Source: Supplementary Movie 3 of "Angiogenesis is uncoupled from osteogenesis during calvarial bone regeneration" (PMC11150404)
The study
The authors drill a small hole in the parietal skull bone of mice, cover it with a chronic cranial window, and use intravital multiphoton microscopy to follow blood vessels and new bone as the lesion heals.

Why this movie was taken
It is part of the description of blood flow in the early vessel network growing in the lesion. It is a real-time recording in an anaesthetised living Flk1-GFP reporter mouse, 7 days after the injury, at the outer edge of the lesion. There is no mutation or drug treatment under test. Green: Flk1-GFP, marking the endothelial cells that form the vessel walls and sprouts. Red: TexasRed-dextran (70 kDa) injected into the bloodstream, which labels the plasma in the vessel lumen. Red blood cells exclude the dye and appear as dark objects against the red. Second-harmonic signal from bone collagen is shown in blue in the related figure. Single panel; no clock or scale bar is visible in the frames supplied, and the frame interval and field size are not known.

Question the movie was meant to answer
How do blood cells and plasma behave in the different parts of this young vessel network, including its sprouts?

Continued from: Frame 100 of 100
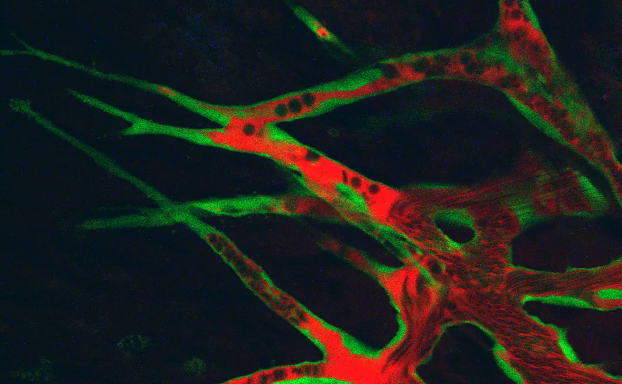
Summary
Flk1-GFP endothelial cells have built a network at the lesion edge in which blood flow is sharply divided. The frame interval is unknown, so times are given as frame numbers. From frame 1 to 100, red cells stream through the wide junction as constantly renewed streaks. The vessel below it switches repeatedly between long trails and rounded, slowed cells, while plasma-rich and cell-rich lanes separate at the branch point (frame 80). The stream turns past the mouth of the plasma-rich branch and stirs it; plasma bulges outward there at times (frame 25), furthest at frame 90, and is pushed back within a frame. Inside, a red cell reverses in most frames, over one and a half to two and a half cell diameters. Farther out, the lone cell, arch trio and long sprout's column stay held apart from small movements. Two red cells climb from the far limb into the arch crest (frames 7–18), where the packed row then creeps toward the trio, and the vessel feeding the far limb loses its red cells to plasma at frames 49–54. An elongated dye-free body beside the partition draws back and disappears by about frame 81; otherwise the endothelial walls do not visibly remodel.

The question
Partly answered. Three behaviours coexist: fast through-flow in the junction; intermittent passage in the vessel below and the far limb, where cells stay distinct but are mostly replaced from frame to frame after about frame 18; and lumens whose blood is held but rocked (plasma-rich branch, arch, sprouts, side vessel at the long sprout's base). The rocking shares one rhythm: the deep branch cell, its neighbour, the arch trio, the long sprout's column and the side-vessel row all peak near 0.44 cycles per frame, while vessel walls shift by less than a tenth of a cell. In the long sprout the movement fades from about a third of a cell at the open end to almost nothing near the tip. This favours a common pressure pulse reaching held blood over independent local swirling alone. The rhythm may be aliased, so heartbeat and breathing cannot be told apart. Plasma reaches into the base of an upper sprout without red cells, whereas the long sprout holds a red-cell column; beyond both, the tapering processes lack detectable dextran. The movie cannot show whether plasma itself moves within uniformly bright segments or give velocities.

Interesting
1. The arch trio and lone cell stay held although the lumen looks continuous from the junction to the far limb. The authors' Supplementary Movie 4, which covers the neighbouring field, shows the far limb narrowing into a perfused hub joined to the same junction. The loop is therefore fed from both ends, and nearly balanced pressures could stall its middle while red cells pack in from one side; a hidden block remains possible. Stasis is clear; its cause is not. Volumetric imaging, flow modelling and reimaging days later would test this, including whether stalled loops open or regress.

2. The long sprout's red cells are packed distally, with clear plasma at its base. Plasma loss through an immature wall could concentrate them, or they may remain from earlier flow. Confidence is low, as no dextran leak is obvious. Smaller tracers and imaging the sprout as it fills would help.

3. At least one dark cell occupies the partition tip in most frames; the one that stays to the end arrived around frame 13, and the original neighbour fades. In a microfluidic bifurcation, red cells also linger by stagnating at the apex (PMC11480766), but adhesion of a leukocyte is equally possible here. Confidence is moderate for retention, low for identity. The dye-free body that withdraws along the partition could be a crawling cell or a closing cleft. Red-cell and leukocyte labels, faster scanning and adhesion blockade would distinguish these.

